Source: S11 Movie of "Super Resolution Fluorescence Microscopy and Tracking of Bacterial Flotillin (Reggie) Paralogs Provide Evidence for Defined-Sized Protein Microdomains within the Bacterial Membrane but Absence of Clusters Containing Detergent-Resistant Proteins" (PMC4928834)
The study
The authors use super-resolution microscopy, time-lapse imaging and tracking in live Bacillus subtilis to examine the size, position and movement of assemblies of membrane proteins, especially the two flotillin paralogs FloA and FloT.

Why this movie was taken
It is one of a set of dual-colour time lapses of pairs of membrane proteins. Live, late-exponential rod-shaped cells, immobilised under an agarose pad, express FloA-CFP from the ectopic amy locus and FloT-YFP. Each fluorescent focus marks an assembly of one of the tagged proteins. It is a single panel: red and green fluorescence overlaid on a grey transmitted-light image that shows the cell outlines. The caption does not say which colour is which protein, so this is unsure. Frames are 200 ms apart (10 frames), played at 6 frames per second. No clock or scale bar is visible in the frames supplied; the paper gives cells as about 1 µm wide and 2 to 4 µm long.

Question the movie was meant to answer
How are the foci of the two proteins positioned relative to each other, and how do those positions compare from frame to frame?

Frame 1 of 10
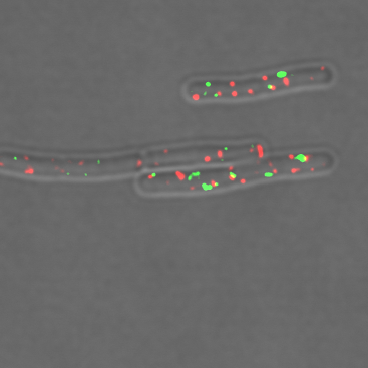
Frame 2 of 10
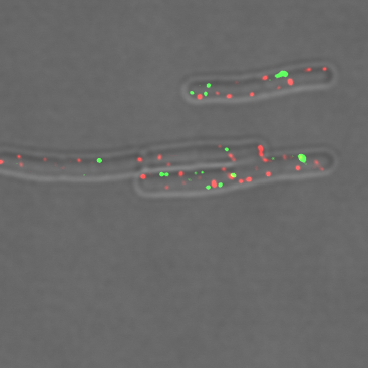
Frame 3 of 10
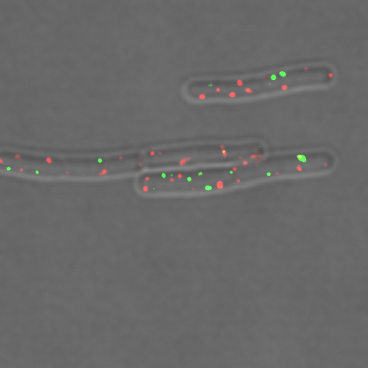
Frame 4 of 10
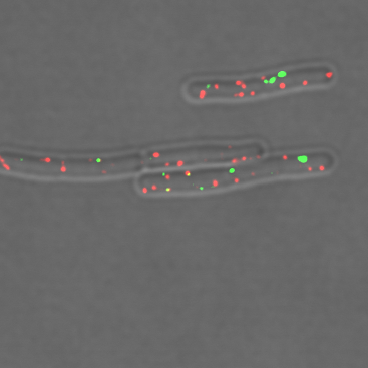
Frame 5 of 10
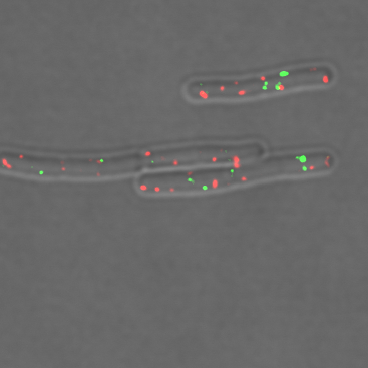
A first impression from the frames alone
A mid-rod site holds rarer-paralog signal in every frame and is repeatedly touched by the common paralog. Frames: signal of the rarer flotillin lies within a fraction of a cell width of the same mid-rod place in all ten frames. It is bright in 1, 2, 4, 5, 8 and 9, small or faint in 3, 6 and 7, and compact in 10. Common-paralog signal overlaps or touches it in about half the frames (1, 2, 6, 8, 10). The notes treated these as unrelated brief contacts and named only three steady patches. Inference: this may be one anchored assembly or platform that brightens, dims and is revisited by the partner. Because it lies close to the middle of a long rod, a future or hidden division site is a candidate. Known: flotillins have been linked to cell-wall and membrane functions. Alternatives are several mobile foci crossing a crowded place, or signal from the touching neighbour cell.

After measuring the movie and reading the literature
Slow flotillin spot at a possible division wall
One flotillin, probably FloT, stays near the middle of one long bacterial rod throughout a 2-second movie, perhaps at a dividing wall, but this protein normally moves slowly enough to explain that, and its partner's touches are not timed to it.

The septum cannot be proved here: no membrane dye or division marker was imaged, and only one site in one rod of one movie was counted.

Flotillins are membrane proteins that gather in small assemblies. The first reader proposed that the rarer one, shown green, holds one mid-rod place throughout and is repeatedly touched by the commoner red one.

The persistence is real. Green lies within a few pixels of one place in 9 of 10 frames, with a faint trace in frame 6, and no random placement along the rod in 2,000 trials matches it. Drift is at most half a pixel. But two other patches are held in all ten frames and several recur. Nor does the persistence require an anchor: FloT mobility read from the paper's Fig 7, with a pixel size inferred from cell width, predicts roughly the spread seen.

The contacts are real but not special. Red lies within 4 pixels of 7 of 9 foci, against 31% at random places. Red from other frames gives the same 78%. The place is simply red-rich, perhaps because a second membrane or the touching neighbour is there.

Is it a septum? For: the site lies at 0.48 of the rod's length, on its strongest interior dark dip, and the overlay colours do not create that dip. The focus varies more across the rod (2.05 pixels) than along it (0.87). The isolated upper rod's strongest dip has green in 7 of 10 frames. In Movie S9, 12 of 21 persistent FloT spots lie near persistent SecA bands, against 3.7 by chance; those bands are probable, not proven, septa.

Against: only 2 of 9 recurring sites sit on a strongest dip (p=0.058). The one clear junction, in the filament, has green in just 3 of 10 frames, and the rod's second dip in 2. The steadiest patches are off the dips, another site shows a similar across-rod spread, the dip is absent on the rod's far side, and the end of the contact line with the neighbour could produce it. I put the septal location at about 50%. Green being FloT is inferred from its being fewer and steadier, as in S3 against S2.

The source paper reports slow or static FloT and flotillins at division sites (S6), and uses this movie only to say the two do not track together. The nearest paper, PMC3551649, found FloT at the septum in 22% of cells and attributed it to random movement. What remains new is one two-second example. A membrane dye and longer tracking in isolated cells would decide between retention and slow diffusion.

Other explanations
1. Ordinary slow FloT assembly on the side wall, no septal link: about 33%. For: at least 8 other recurring sites, most away from dips; the paper's FloT mobility predicts it. Against: mid-rod position on the strongest dip.
2. Several mobile foci crossing a crowded place: about 7%. For: y jumps 170 to 176, 26-fold brightness change, near-absence in frame 6. Against: no shuffle reaches 9 frames; along-rod spread 0.87 px.
3. Signal from the touching neighbour: about 7%. For: close to the contact line, and the grey dip may come from that contact. Against: centroids at y 170-176 lie inside the lower rod, below the bright contact line at y about 165. Some red at y 160-168 probably belongs to the boundary or neighbour.
4. Platform that specifically recruits the partner: about 3%. For: red proximity 7 of 9 against 0.31 at random places. Against: time-shifted red gives the same 0.78; 4-10% of random places match.
5. Drift, overlay or decoding artefact: not supported.

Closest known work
Nearest, opened at passages: PMC3551649. Same: FloT-YFP at the septum (26% of 184 foci on septal/polar membrane; 22% of 148 cells). Differs: attributed to random movement, FloT only. Left as new: one example over 2 s with FloA imaged alongside, in one rod.
PMC4928834 (source, opened): slow and static FloT, flotillins at division sites, no joint tracking.
PMC4409396 (opened at passages): FloA and FloT interact but distribute unevenly; no septal time course in the passages read.
PMC7360373 (opened at passages): flotillin loss raises peptidoglycan and lipid-dye staining at septa; a functional link only.
Not opened: PMC4312047, PMC8581546, and PMC3415494 (cited in a check for FloT with FM4-64 at mid-cell).

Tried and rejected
Time-linked partner contact: red from other frames gives the same 0.78. False dip from overlay: B on/off test negative; a colour-masked grey image had no uncoloured frames at the site. Drift: at most 0.5 px. General rule that recurring green sites sit on grey dips: 2 of 9, p=0.058 (top dip); 4 of 9, p=0.028 (top three). Clear junction and second dip as positive controls: green in only 3 and 2 of 10 frames. Pixel-level S9 comparison was weak (0.24 in persistent SecA pixels, 0.18 elsewhere); the spot-level test was positive (12 of 21). Anchoring: not required by the mobility in Fig 7.

